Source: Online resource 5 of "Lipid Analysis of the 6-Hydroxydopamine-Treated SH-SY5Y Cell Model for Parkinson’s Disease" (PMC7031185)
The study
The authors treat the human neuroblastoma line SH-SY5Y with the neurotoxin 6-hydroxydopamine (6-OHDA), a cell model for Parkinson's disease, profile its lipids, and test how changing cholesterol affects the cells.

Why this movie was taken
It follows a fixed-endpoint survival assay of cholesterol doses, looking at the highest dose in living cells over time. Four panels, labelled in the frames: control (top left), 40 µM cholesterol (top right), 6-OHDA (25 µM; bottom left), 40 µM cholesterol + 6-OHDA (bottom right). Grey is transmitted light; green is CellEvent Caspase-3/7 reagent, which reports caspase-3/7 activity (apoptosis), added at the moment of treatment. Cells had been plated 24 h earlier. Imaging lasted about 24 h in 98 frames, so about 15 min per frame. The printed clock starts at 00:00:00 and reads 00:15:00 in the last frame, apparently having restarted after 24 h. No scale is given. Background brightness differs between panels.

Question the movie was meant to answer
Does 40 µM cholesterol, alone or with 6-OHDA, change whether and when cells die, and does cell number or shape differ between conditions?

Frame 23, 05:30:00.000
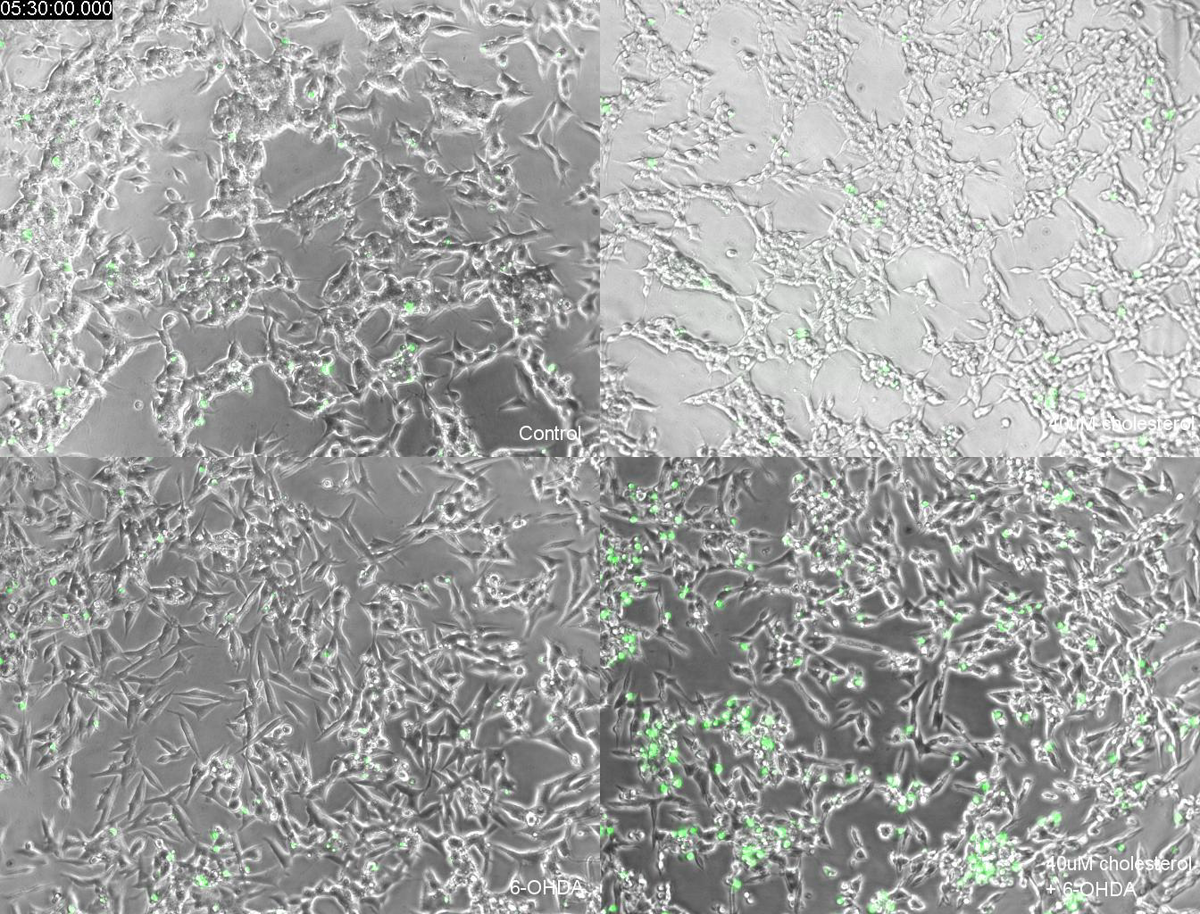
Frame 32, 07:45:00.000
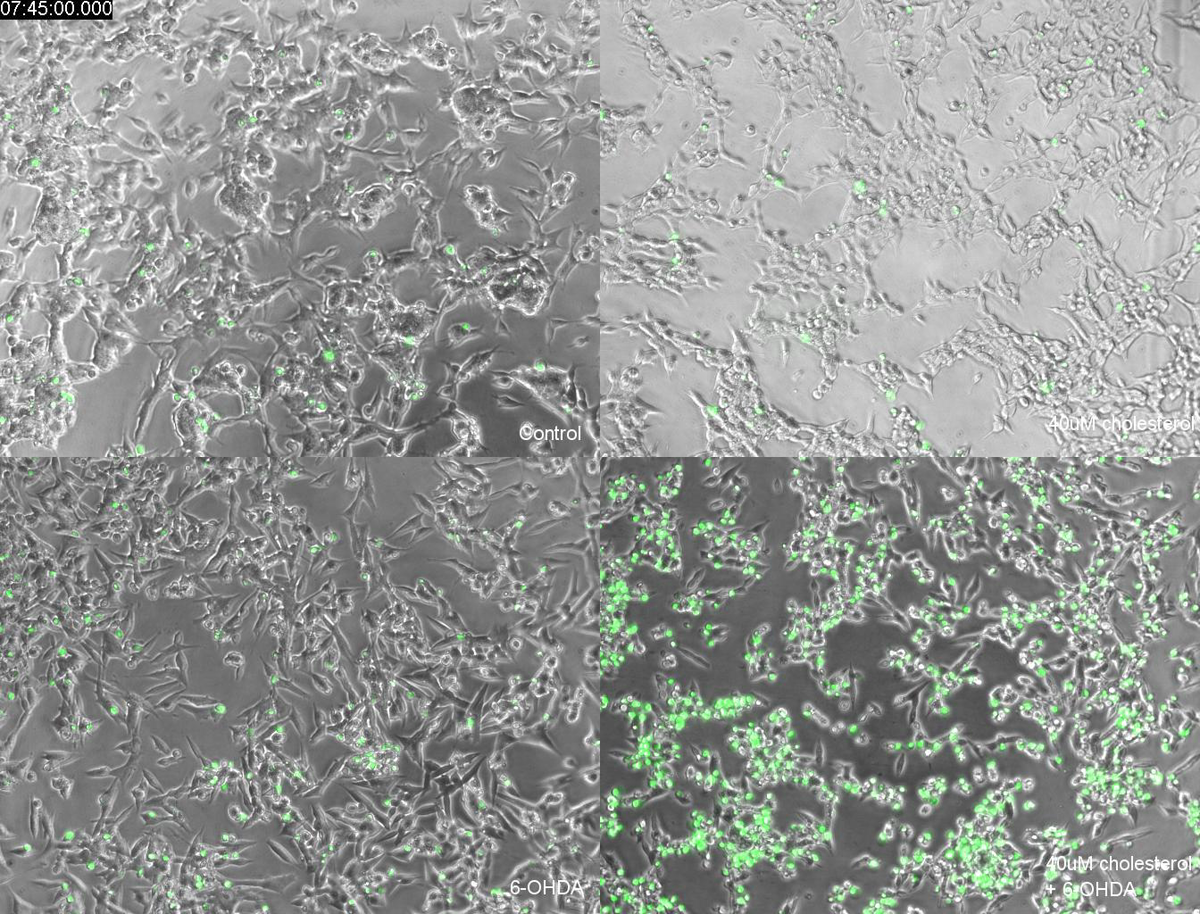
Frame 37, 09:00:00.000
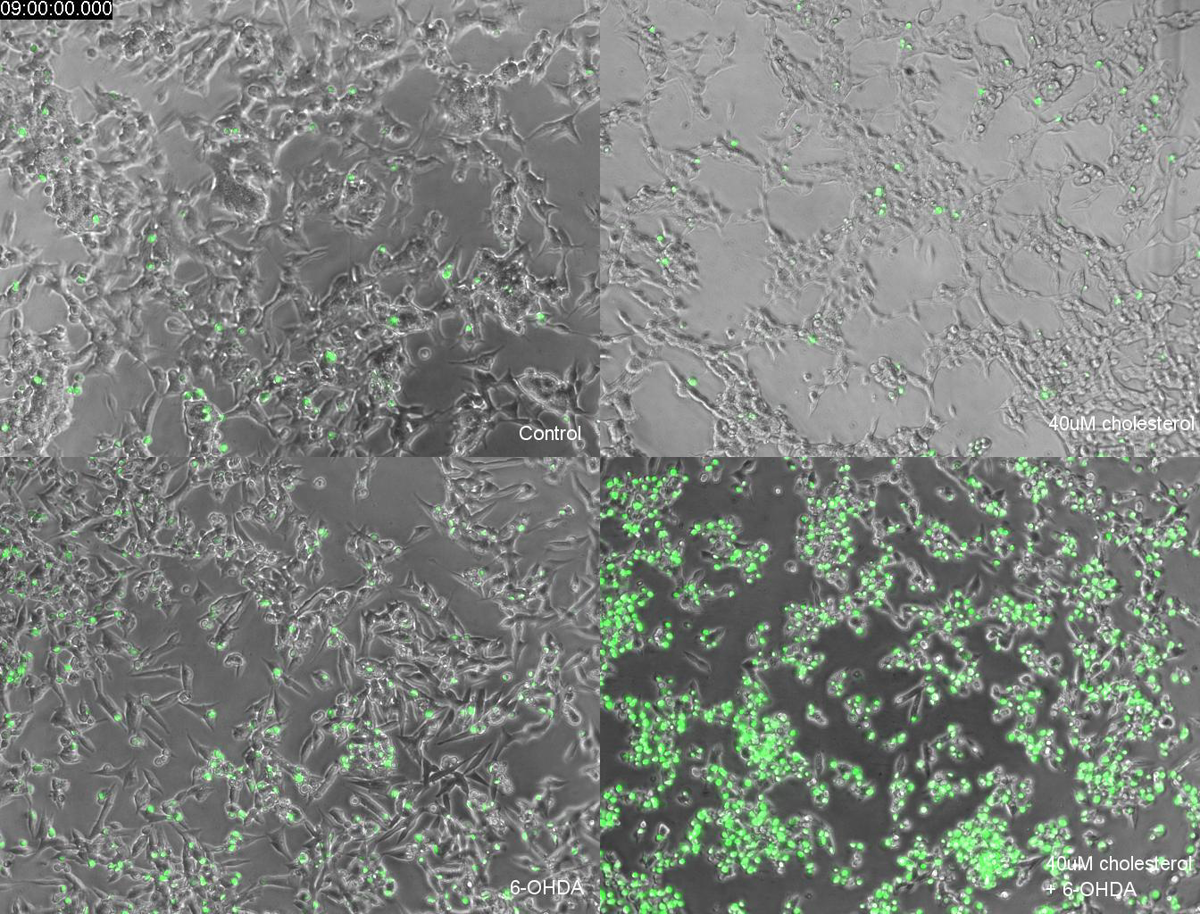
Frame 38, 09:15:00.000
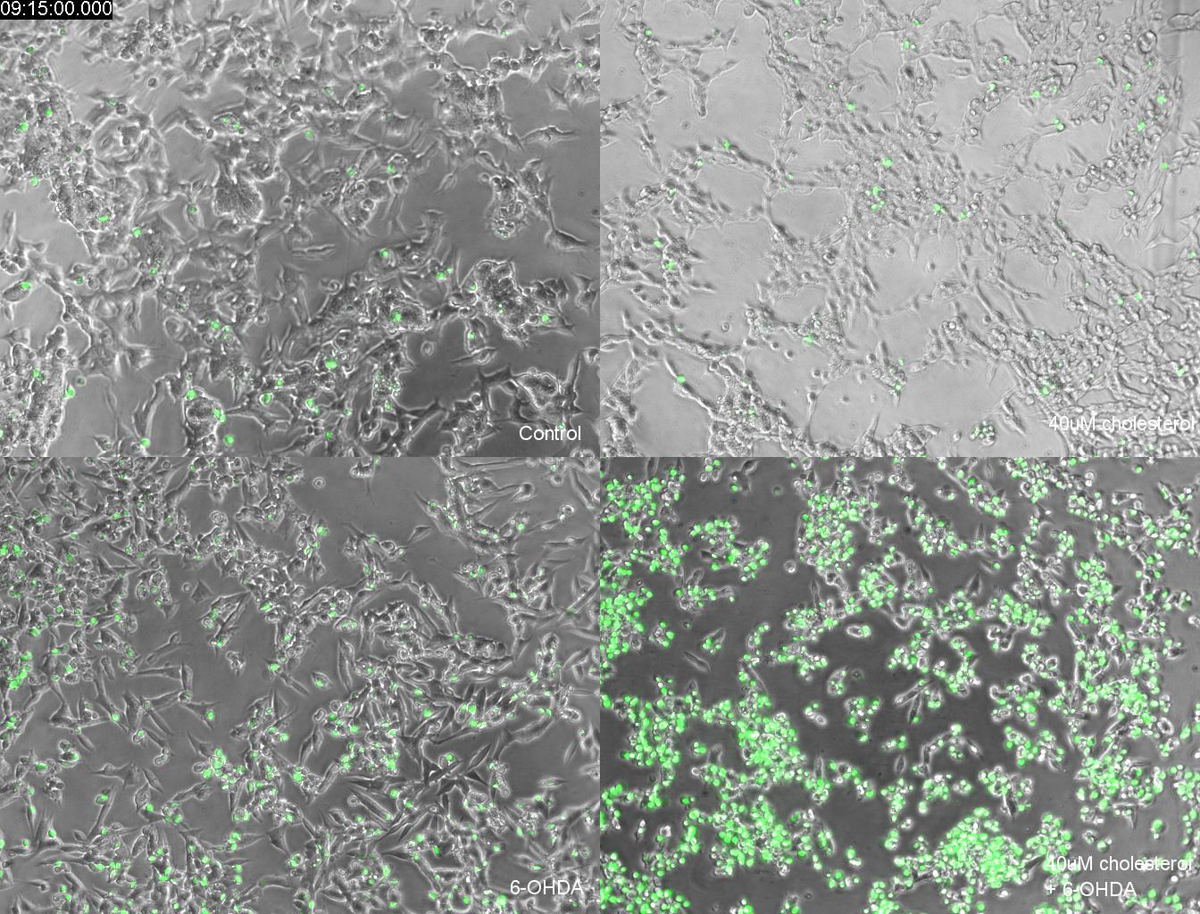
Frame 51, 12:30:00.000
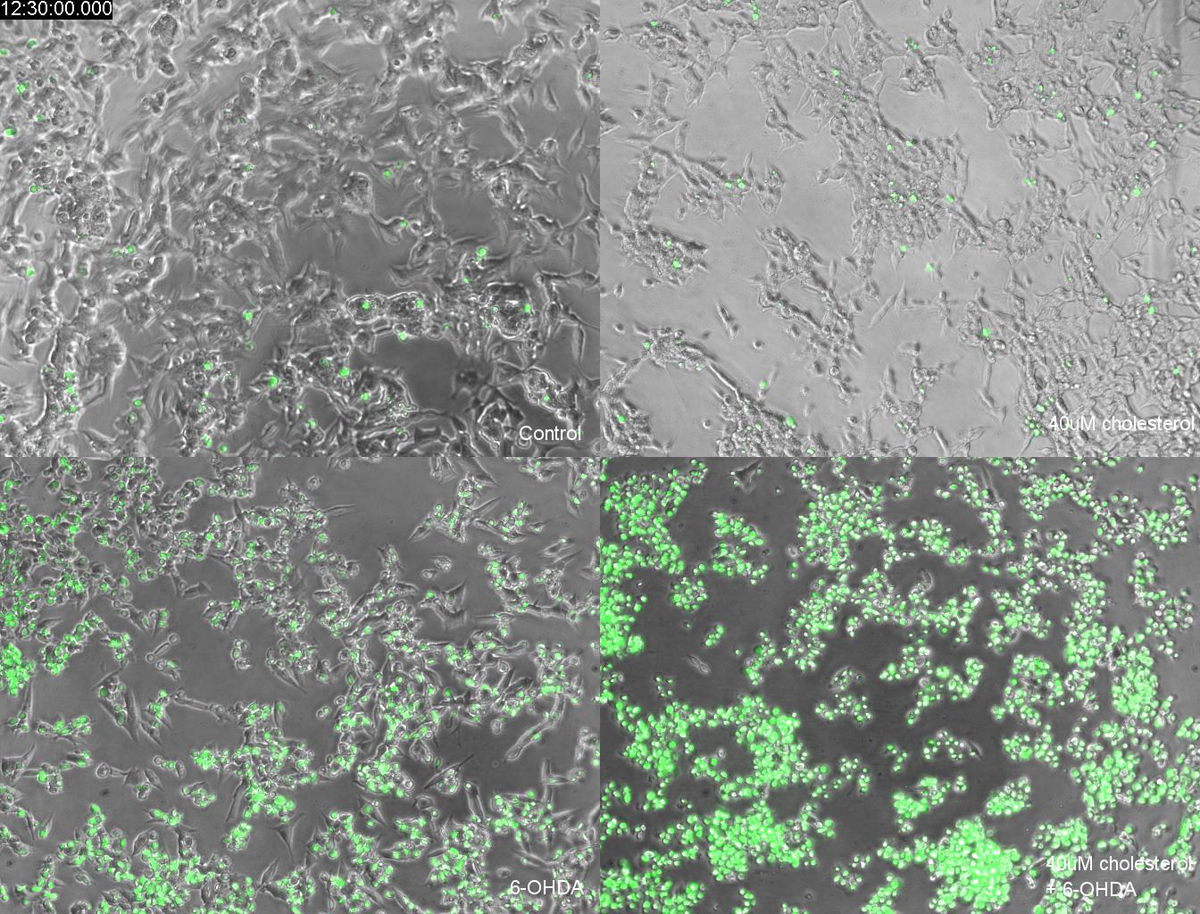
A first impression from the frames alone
The clumps that activate caspase-3/7 first also keep the reporter signal longest. Seen: patches along the left side and lower left light up first (about 4-5.5 h), become the brightest, and still carry clear signal at 24.25 h. The upper-centre mound and diagonal strand light up hours later (mostly 8-11 h), show smaller, paler spots, and are nearly unlabelled by 18-24 h although their cells stay in place. Established: if dye were lost at a fixed interval after death through secondary necrosis, early-dying cells should fade first. Inference: early and late deaths may differ in kind. Early cells may complete strong caspase activation and DNA condensation, while late cells run short of ATP and die with weaker caspase activity and earlier membrane leakage. This complicates my earlier reading of fading as a simple time-after-death clock. Uneven fluorescence illumination is a serious rival, because the toxin-only panel also keeps its strongest signal toward the left and lower edges.

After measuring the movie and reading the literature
Bright patches seem to light first, fade last
In the dish given cholesterol plus toxin, some cell clumps switch on the cell-death dye visibly earlier and keep it longer, but much of this pairing is expected simply because those clumps are displayed brighter, and only a weak, uncertain link between early start and slow fading is left.

Not possible here: flat-fielding raw fluorescence, moving the dish, a membrane dye or an ATP sensor. One well per condition was filmed, so cause and mechanism stay untested.

The first reader saw that, in cells given cholesterol and 6-OHDA, clumps at the left and lower left light up first with the caspase dye and are still green a day later, while an upper-centre mound and a diagonal strand light later and fade sooner. They suggested two kinds of death, and named uneven lighting as a rival.

The pattern is visible: four of four early patches pass a fixed signal level at 4-5 h and end with 18-24% of peak; mound and strand pass it at 6.5 h and end with 7-10%. It is weaker than described. Half-rise is 8-9 h in all nine patches measured, and half-fall differs by 1-1.5 h.

Displayed brightness links the two traits. A bright patch crosses a cut-off early on the way up and late on the way down. Over 136 tiles, onset by a fixed threshold predicts residual signal (rho -0.53), falling to -0.29 at equal peak brightness and to -0.17, no longer excluding zero, with position also fixed. Lighting is uneven: haze lies at nearly the same place in two wells, and spot brightness falls similarly across both toxin wells (rho 0.82). Dimming early patches and subtracting an assumed black level explains about the whole onset gap and 76-90% of the residual gap in the median of 16 pairs, though few single pairs match closely, and without a black level it explains no residual gap.

Several results go the other way. Correcting the field from the toxin-only well removes at most about a third of the correlation, and named patches still differ, 16-24% against 1-5% of spots. Tile persistence does not repeat by field position between wells. At matched brightness, mound and strand nuclei fade faster, in small groups. Locally early nuclei keep slightly more signal (0.19, CI 0.04 to 0.32, 710 nuclei), but only two of four versions exclude zero. The sturdier predictor is crowding: neighbour number predicts retention in four of four versions, from real shelter or overlapping light.

Whether the cells that died first are those still lit cannot be settled; two tracking methods disagree.

The paper uses the movie only for earlier death with cholesterol. Shading bias is well known, as is probe loss after caspase activation. I judge the pairing more likely than not mainly a display and brightness effect (about 55%), with a weak residue left open.

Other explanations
1. Early and late deaths differ in kind (late cells short of ATP, weak caspase, early leak). For: residual early-persistence link at fixed brightness (-0.29 tiles; 0.19 nuclei), faster fading of mound and strand nuclei at matched brightness. Against: half-rise is nearly simultaneous in 9 of 9 patches; the right-hand clump lights late (25% at 6.25-7.5 h depending on correction) yet holds 73-84% of its maximum spot count at 18 h (though only 5-12% at the end after correction, which goes the other way); link absent in toxin-only tiles. No ATP or membrane readout. About 8%.
2. Crowding: real slower dye loss, or piled-up out-of-focus light. For: neighbour number predicts retention at fixed brightness and position in 4 of 4 versions, both wells. Against: overlap alone could give this. About 40% as a material contributor, overlapping with the best explanation.
3. Simple clock of time after death. Strict spot tracks: onset-lifetime rho -0.01 (1983 tracks, combination) and -0.08 (1506, toxin-only); earlier spots vanish earlier (0.62 and 0.74). Against trusting it: tracks break as clumps contract, and median track life (4.5 h) is much shorter than patch signal. In tracks starting before 13 h the combination gives a small positive onset-lifetime link (0.09). A loose backward linker gave the opposite picture, 50% of 246 end-lit spots dating before 6 h, but can hop to neighbours. Undecided.
4. Late recruitment within early patches. Not separable with these tracks.
5. Bleaching or lamp drift as sole cause: toxin-only signal still rises after 13 h while the combination falls. Under 5%.
6. Grey rescaling or saturation: frame grey changes are large, but pixels above 230 at the end are few and similar in mound (3.9%) and bottom-centre (3.5%). Minor.

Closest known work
PMC5472168 (BaSiC; passages opened) is nearest to the favoured explanation: uneven shading biases single-cell time-lapse fluorescence and can hide or distort changes. Different cells, no caspase dye.
PMC5253725 (passages opened) is nearest to the biology: with a FRET caspase probe, most cells go from apoptosis to secondary necrosis with probe loss 45 min to 3 h after caspase activation. It uses a soluble protein probe and, in the passages read, does not relate onset to signal lifetime or to patches.
PMC4683324 (passages opened): CellEvent time-lapse counts in NG108-15 cells; no fading analysis in the passages read.
Abstracts only, not opened: PMC8720079, PMC5216131, PMC12697764 (secondary necrosis), PMC4359755 (illumination correction), PMC8289853 (permeabilization dyes).
Left as new, if real: only the weak link between local early onset and slower dye loss at equal brightness, and the effect of neighbour number; both unproven. Searches in checks gave no match.

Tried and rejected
Single-spot tracking as a lifetime measure: strict tracks fragment, loose linking hops, and they disagree. Phase-image motion as a dye-free death time: all patches stop at 13.25-15.5 h, too coarse to rank. Illumination as the sole cause: rejected, because cross-well flat-fielding leaves most of the correlation and tile persistence does not repeat by field position. Mapping the field from control wells: too few long spots. My first statement that brightness explains about 70% was lowered after a check.

